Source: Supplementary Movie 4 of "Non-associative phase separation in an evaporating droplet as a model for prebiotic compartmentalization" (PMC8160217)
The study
The authors let small water droplets containing two neutral polymers, polyethylene glycol (PEG) and dextran, evaporate on glass, as a model for prebiotic chemistry, and follow the polymers and nucleic acids inside them. There are no cells.

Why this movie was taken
It follows RNA in such a droplet. Broccoli RNA aptamer, transcribed beforehand, was added 1:10 by volume to a 9 wt% PEG, 4 wt% dextran solution; a 0.5 µL droplet was pipetted on a glass slide (22 °C, 55–65% humidity). Left panel: bright field (blank in the first frame). Right panel: green fluorescence of the aptamer bound to the dye DFHBI-1T; dextran carries no separate label here. The matching outlines suggest both panels show the same droplet, but this is not stated. Scale bars 200 µm. Printed clocks run to about 209, apparently seconds; the first reading is faint, probably 00.000.

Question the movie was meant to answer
How is the RNA aptamer distributed in the droplet as water evaporates, and does that distribution change over time?

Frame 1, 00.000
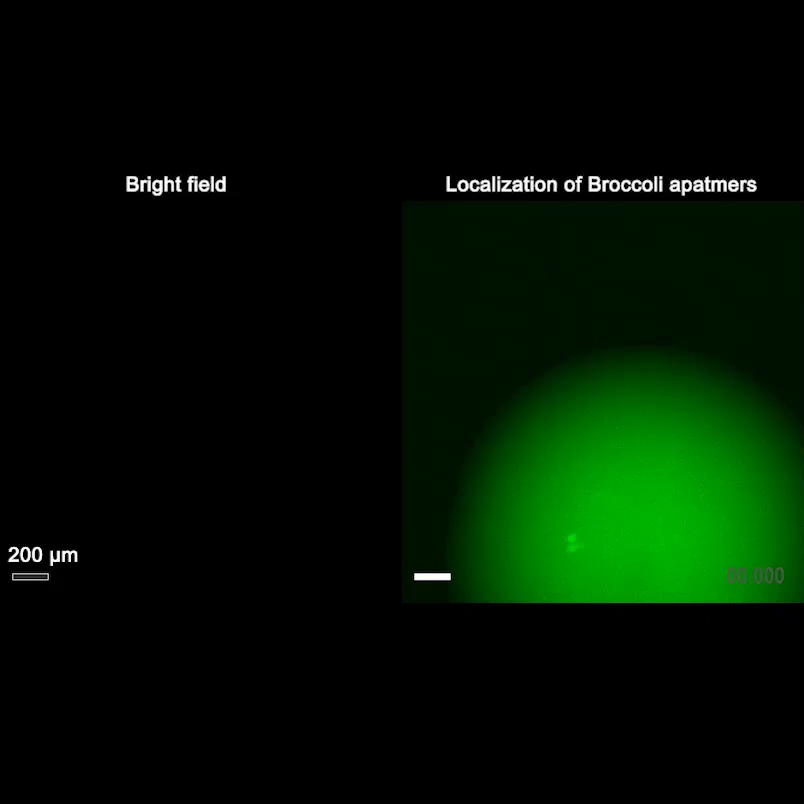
The system is a cell-free drop of water holding two neutral polymers, PEG and dextran, with a folded RNA, the Broccoli aptamer. Broccoli binds the dye DFHBI-1T in a pocket and makes it fluoresce, so the signal reports folded, dye-bound RNA rather than all RNA. Concentrated PEG and dextran are known to exclude each other and separate into two watery phases, and nucleic acids often favour the dextran-rich one. In drops with a pinned edge, water usually leaves fastest at the thin rim, so demixing could begin there and outward flow could carry solutes. The experiment asks whether drying alone can turn evenly dissolved RNA into local pools, as a membrane-free prebiotic compartment might.

At the start, the aptamer is already folded and dye-bound, and appears dispersed through the drop: the signal falls smoothly from the interior to the rim, with no bright ring or resolved RNA-rich domains. That gradient probably reflects the thicker liquid in the middle of the dome, not RNA enriched there. The paired bright specks are isolated, perhaps aggregates or debris, and the fine grain is too close to image noise to read as phase droplets. With bright field blank, the polymers' own phase state cannot be judged yet.

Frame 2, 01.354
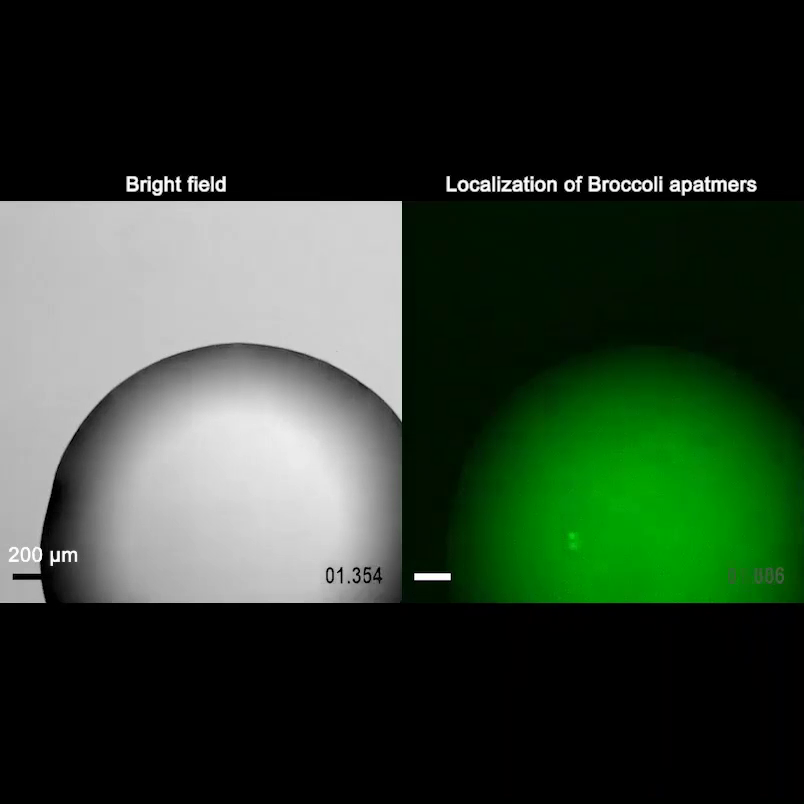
The PEG and dextran still appear to be mixed in one liquid. Bright field, now visible, shows a clear interior with no droplets, cloudiness or internal boundary, which demixing should produce once domains grow large enough to scatter or bend light. Domains too small to resolve, or too close in refractive index, remain possible, especially in the dark band at the rim. That band is most simply the sloping liquid surface bending light away, not a polymer-rich layer, and it supports the earlier reading of a dome whose thicker middle gives more aptamer signal.

The RNA has not visibly relocated: its signal still fades smoothly toward an edge that has held its position, with no ring or pools. It looks slightly dimmer, more so toward the rim, but one step cannot separate this from light-driven loss of DFHBI-1T fluorescence or exposure variation. About a second of drying has probably removed too little water to push the polymers into demixing.

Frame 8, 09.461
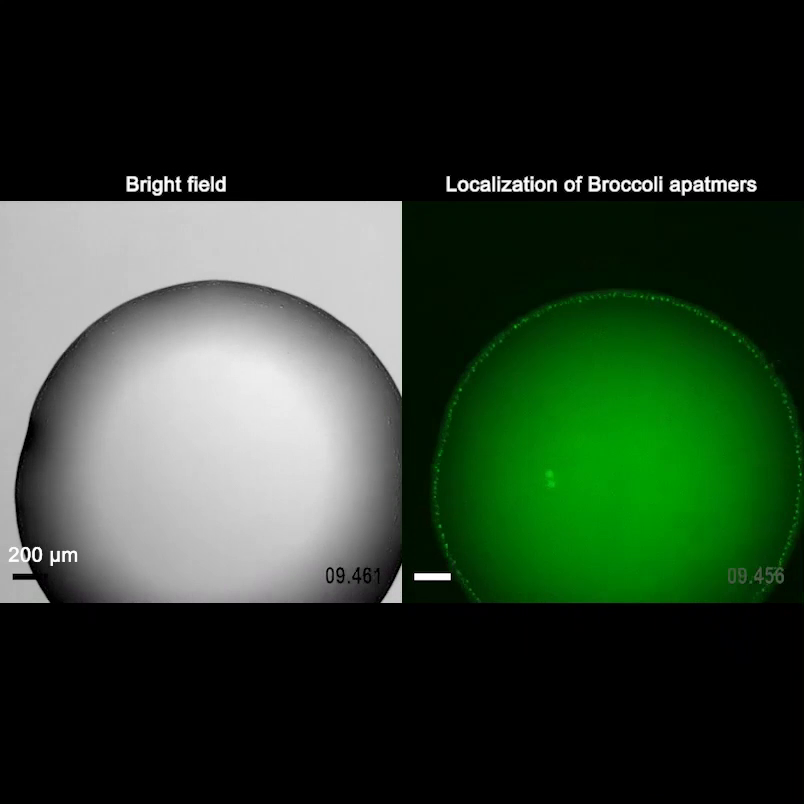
The drying drop has begun to demix at its rim, and the RNA is concentrating there. A faint aptamer line is already present by about 2.7 s, roughly 60 µm inside the contact line; it becomes beaded over the next few seconds, and by 9.46 s is a string of separate bright spots about 0.1 mm inside the edge. Outside this string the aptamer signal falls to background. At 1.35 s it still reached almost to the edge, so the outermost liquid appears to be losing its RNA and not merely to be thin. Bright field now shows tiny droplet-like bodies near the edge, while the interior stays clear and its aptamer signal smooth. The whole drop shifted in view, but its diameter is unchanged, so the contact line looks pinned.

Water probably leaves fastest at this thin edge, pushing PEG and dextran past their mixing limit there first. The spots are then probably dextran-rich droplets taking up RNA, leaving PEG-rich liquid outside them, although dextran is unlabelled. RNA is known to enrich several-fold in dextran-rich phases (PMC4141154). Carried-in RNA aggregates could also make a beaded ring; fusion or growth of the spots would favour liquid droplets.

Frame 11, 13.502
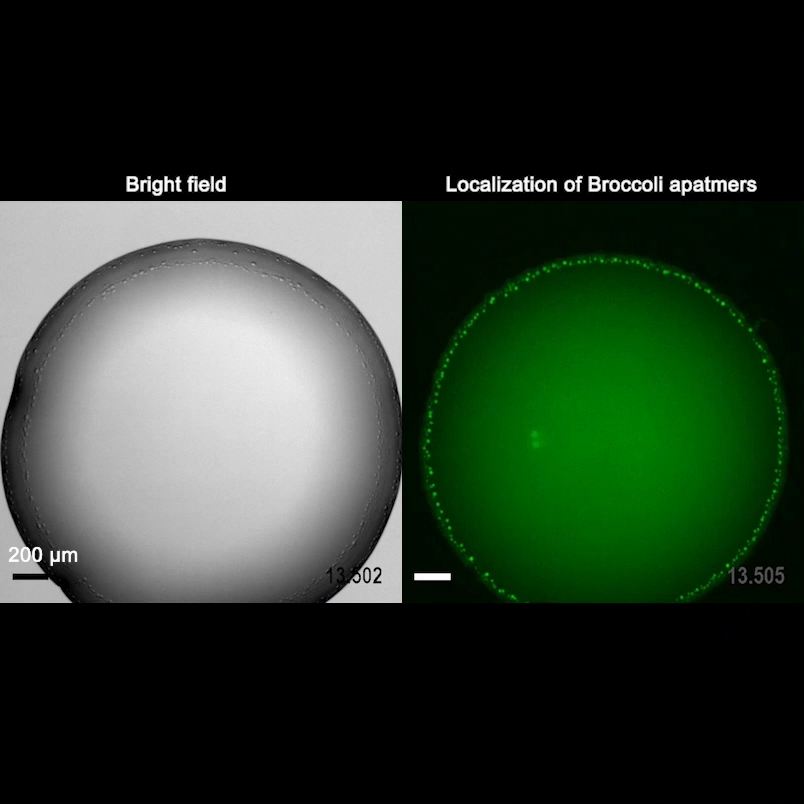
Demixing at the rim is now unmistakable, and the polymer-rich bodies there are growing. The tiny bodies seen at 9.46 s have become distinct, rounded droplets by 12–13 s, and they occupy two bands: one at the contact line and a beaded row roughly 130 µm inward. The RNA-bearing spots also become larger and brighter. Rounding and growth favour liquid droplets over carried-in aggregates, though no single fusion can be followed.

The aptamer forms one ring, about 2.0 mm across. That matches the inner row in a drop 2.3 mm wide, and not the contact line, so the inner droplets probably hold the visible RNA. The liquid outside this ring shows almost no aptamer, while the liquid inside it still does. The inner row therefore probably marks the boundary between demixed, RNA-depleted liquid at the rim and still-mixed liquid inside, perhaps also supplied by droplets carried inward.

The drop's diameter is unchanged, so its edge still looks pinned. The interior's aptamer signal and the isolated specks both dim, but the ring's spots brighten over the same seconds. Lower exposure alone cannot explain that; bleaching may contribute.

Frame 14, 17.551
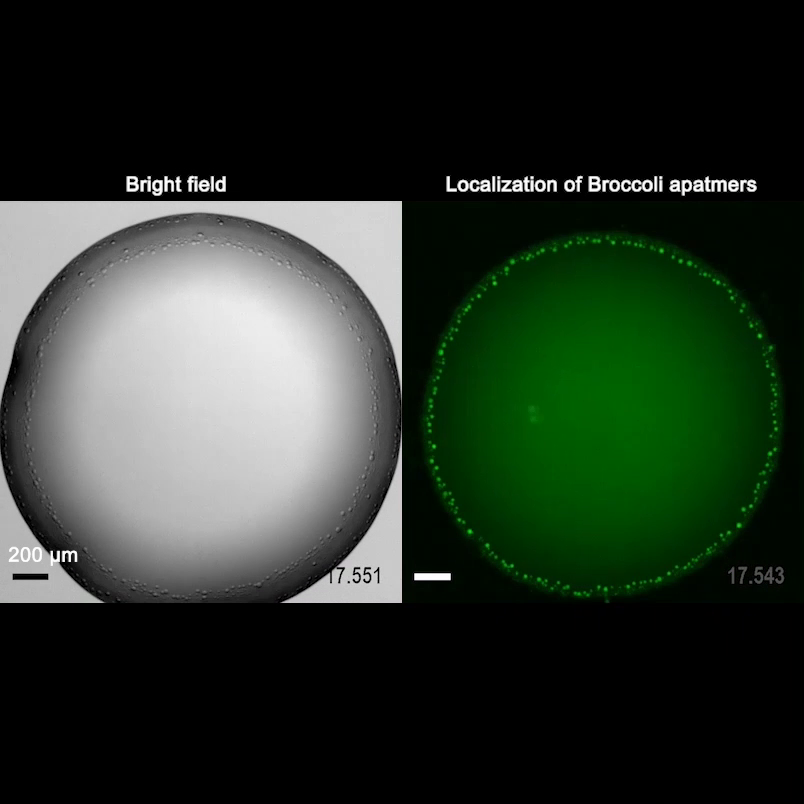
The demixed rim is coarsening, and its main row of droplets is edging inward. The rounded bodies become larger and more uneven in size, with tiny ones still among them, as expected if growth or fusion continues while new droplets form; no single fusion can be followed. The gap between contact line and inner row widens from roughly 130 to 165 µm as the drop's diameter holds, so a retreating edge is not the cause. Probably the zone past the polymers' mixing limit is expanding as water leaves, or surface flow is carrying droplets inward.

The RNA spots also enlarge, and their ring narrows to about 1.95 mm, still matching the inner row. The aptamer signal drops sharply across this ring: it persists in the clear interior and is near background in the outer margin, which is widening. This fits an RNA-poor, probably PEG-rich rim spreading at the expense of mixed liquid.

The interior and the specks dim together while the spots brighten a little. Bleaching or uptake into droplets could contribute; lower exposure alone does not fit.

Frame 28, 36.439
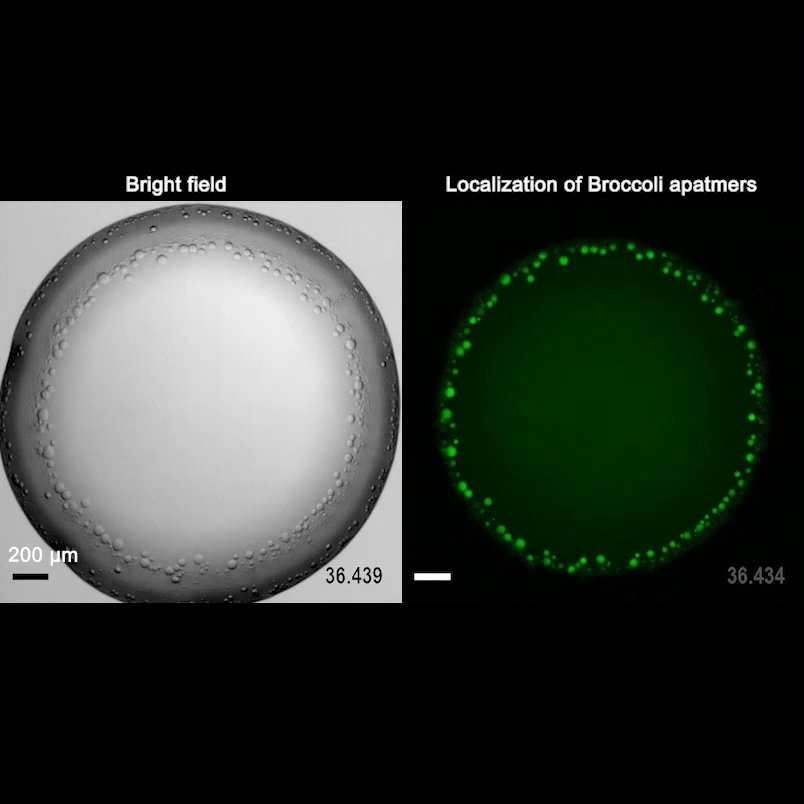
The demixed rim keeps coarsening, now partly by visible fusion, and its RNA-rich droplets are moving inward. At the lower left of the ring, neighbouring droplets join at about 23–24 s, again at 27–30 s, and again at 31–34 s, each passing from touching to one rounded body within a few seconds, as liquids do. Droplets become fewer and larger, many reaching roughly 50–70 µm. Their ring shrinks to about 1.75 mm across while the contact line holds, a steady inward shift of roughly 5 µm per second. The largest droplets lead and tiny ones trail behind; a spreading front of new demixing should put the smallest innermost, so inward transport, perhaps by surface-tension-driven flow, now looks likelier.

Individual droplets match one-for-one between panels, so the inner droplets hold the visible aptamer. Bodies near the contact line show none, and neither does the liquid around them: the RNA-depleted margin is now about 0.2 mm wide, with a sharp step at the ring.

The specks nearly vanish and the interior falls to about half its level at 17 s, while the droplets brighten. Bleaching may contribute, but RNA partitioning and growing droplet thickness are needed too.

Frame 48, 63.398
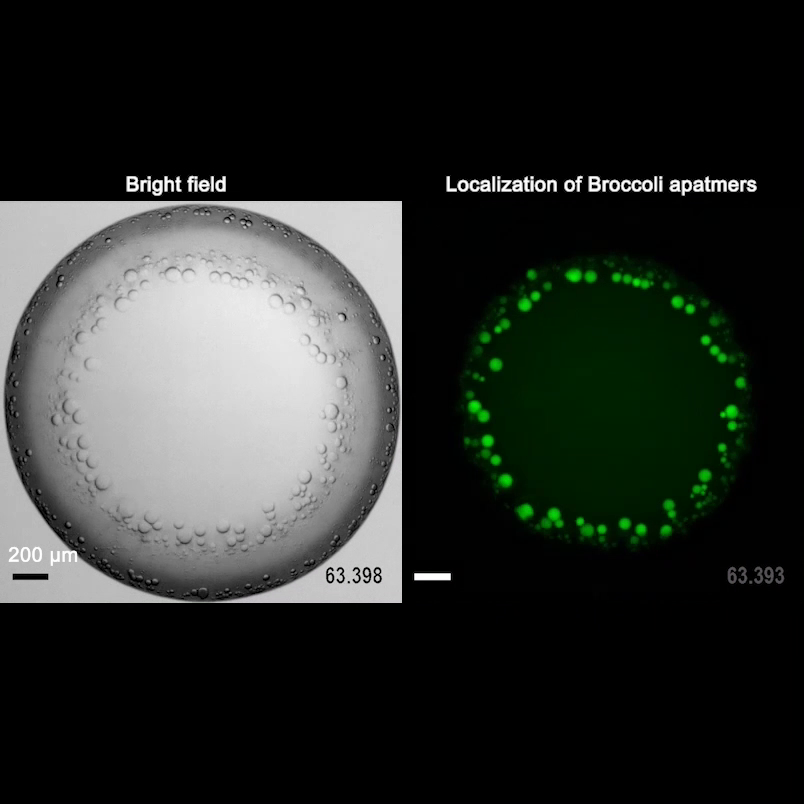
The RNA-rich droplets continue inward at much the same pace, about 5 to 6 µm per second, and keep coarsening by fusion. Their ring narrows from about 1.75 to 1.45 mm. The contact line holds until about 57 s and then starts to slip, but the drop's diameter has fallen only about 2%, so rim retreat cannot account for the ring's movement. Fewer, larger droplets now lead, some 80–100 µm across, ahead of a widening belt of smaller, dimmer ones. This strengthens the case for inward transport, probably by a surface-tension-driven flow, with newer droplets forming behind.

Several fusions can be followed: pairs at the lower left join at about 40 s and 42–45 s, and an overlapping pair at the lower right becomes one round body by about 53 s. Other touching droplets stay separate, perhaps because they lie at different depths or their interfaces drain slowly.

The aptamer stays in this moving population and, weakly, in the clear liquid it encloses. The liquid outside has no detectable aptamer, so the trailing dim droplets may be RNA-poor, though thinness or focus could also dim them. Bodies at the contact line still give no visible signal, and resolvable demixing has not reached the centre.

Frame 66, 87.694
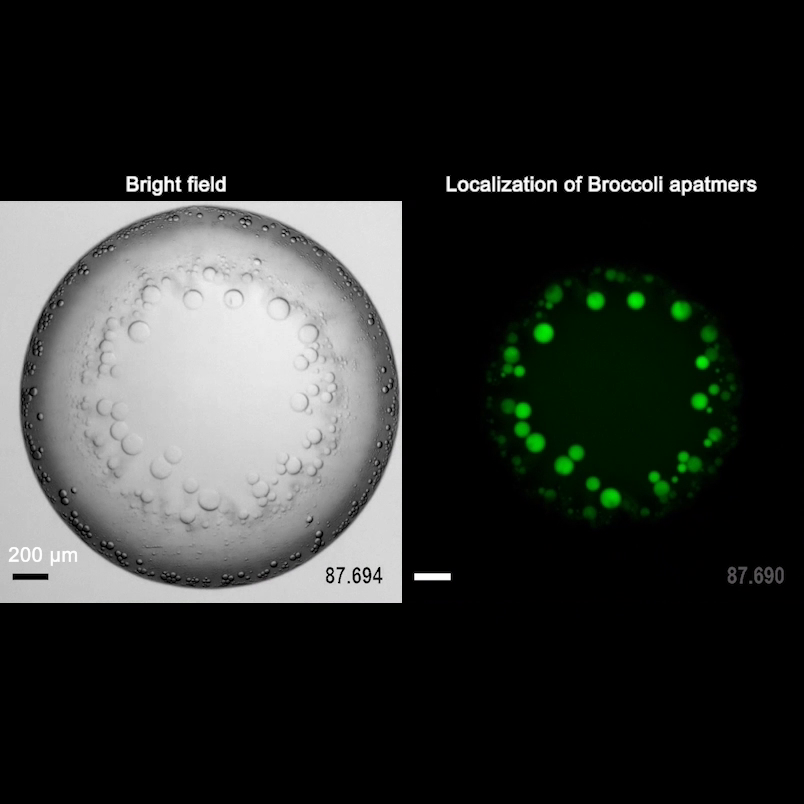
The RNA-rich droplets keep growing by fusion as they move inward. Near the upper left of the ring, two touching droplets at about 80 s become one round body by 84 s, with a diameter close to that expected if their volumes simply added. Two others, near the top, merge by 87.7 s. The aptamer is therefore pooled into fewer, larger compartments, the biggest now 120–130 µm across, while at least one touching pair stays separate.

The leading ring narrows from about 1.45 to 1.05 mm, roughly 8 µm per second at each side, slightly faster than before. The contact line keeps retreating: the drop's diameter falls by another 4%, far too little to explain the ring's movement. Inward flow remains the likeliest driver.

Rim bodies become more numerous but still show no aptamer signal. The RNA-depleted zone behind the ring is now about 0.35 mm wide, while the clear centre keeps a weak signal. Large, dim droplets trailing the leaders sit at the edge of this depleted liquid, so they may hold less RNA, although flatter shape or focus could also dim them.

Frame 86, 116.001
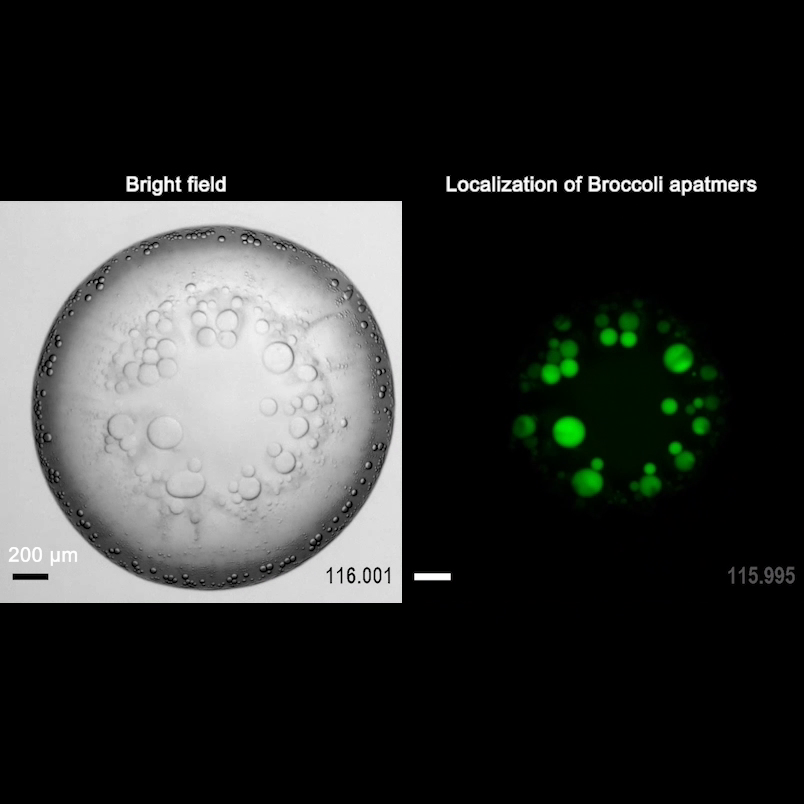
Fusion now dominates, pooling the aptamer into a few large compartments. On the left of the ring, three bright droplets merge between about 92 and 97 s and round up by 102 s; the result then absorbs another merged pair by 116 s, forming a body nearly 200 µm across. Its size fits simple addition of volumes, so little extra uptake is needed.

At the upper right, two dim droplets join each other and then fuse with a bright one around 107 s; the product is round and fairly even by 108 s. A smaller bright droplet fuses into it at about 112 s, and although the outline is round at once, its contents still form a bright band at 116 s. RNA mixing inside these viscous, probably dextran-rich bodies can thus lag behind surface relaxation. Bright and dim regions side by side in one body also suggest that droplets really differ in RNA content.

The leading droplets' ring narrows to roughly 0.7 mm, less evenly but at a similar pace, while the drop shrinks only about 4–5%. Faint radial streaks behind it fit inward flow. Several touching droplets remain unfused, and the centre stays clear.

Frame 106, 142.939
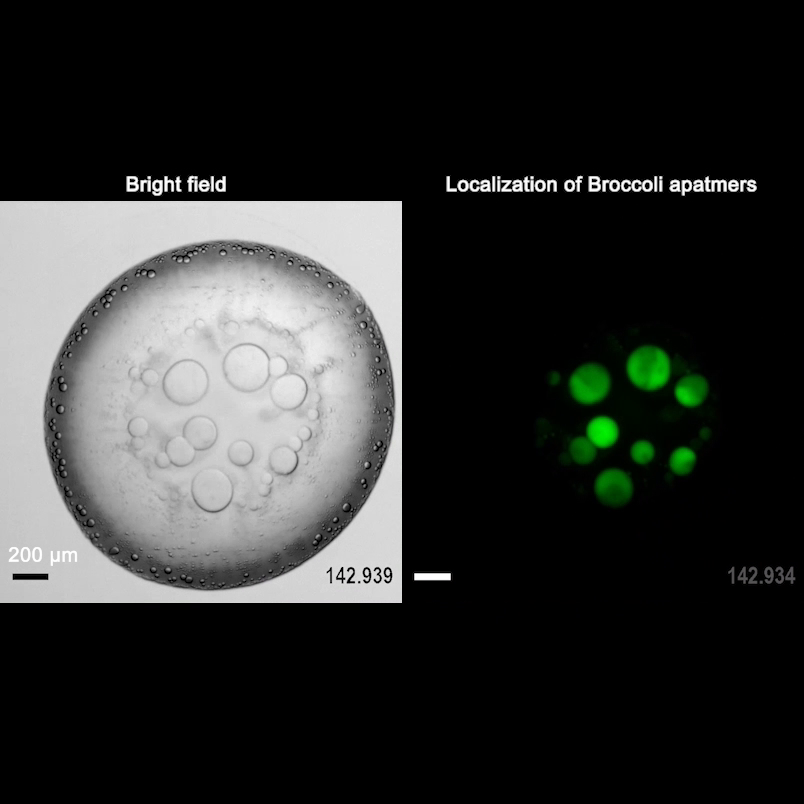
Fusion is now mixing RNA-rich and RNA-poorer droplets as the ring closes on the centre, leaving about eight conspicuous aptamer compartments. The upper-left cluster becomes one bright body by 120 s, takes in a dim neighbour around 125–130 s, and is round but duller by 134 s. The left-hand droplet, which keeps much the same size, stays brightest. Dilution by RNA-poorer contents explains this better than bleaching, which should dim both, though thickness also affects brightness. By 143 s, two more large droplets merge into a body about 250 µm across.

Bright and dim sectors persist after rounding, so internal mixing still lags behind surface relaxation. Fusion is not automatic: the brightest droplet and a dim neighbour stay in contact for over 15 s, perhaps at different depths or separated by a slowly draining film.

Inward movement is now uneven: the brightest droplet advances about 6 µm per second, the bottom one hardly at all. The drop shrinks another 3–4% and becomes less circular, suggesting uneven unpinning. Rim bodies still show no aptamer signal.

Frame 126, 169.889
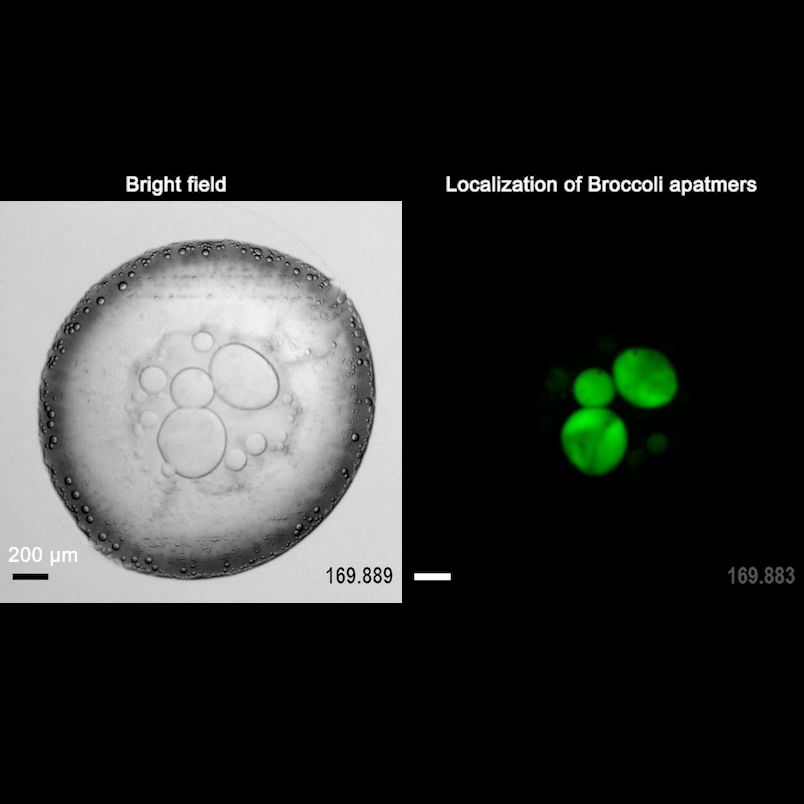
Fusion has now gathered most of the visible aptamer into three large bodies at the centre. Two upper droplets merge by 147 s. The brightest droplet and its dim neighbour finally fuse too, which favours a slowly draining film over different depths as the cause of their delay. The bottom droplet joins them by 152 s, and two smaller ones, merged by 160 s, join by 166 s. The unfused upper-left droplet stays near 230 µm across, so fusion explains most of the growth.

Angular bright and dim patches smear into curved bands, showing that RNA is still being stirred and mixed after the outlines relax. The bottom body, about 380 µm wide, fits added areas better than added volumes, and so does the upper merger. A 0.5 µL drop this wide can be only about 0.24 mm tall at the start, so the largest compartments are probably flattened.

The upper body takes in weakly fluorescent neighbours between about 162 and 168 s: it becomes pointed, then briefly carries a dark corner. That corner beside bright contents in one body suggests that these neighbours are RNA-poor, not merely thin. The three bodies now touch, while the drop shrinks another 3–4%.

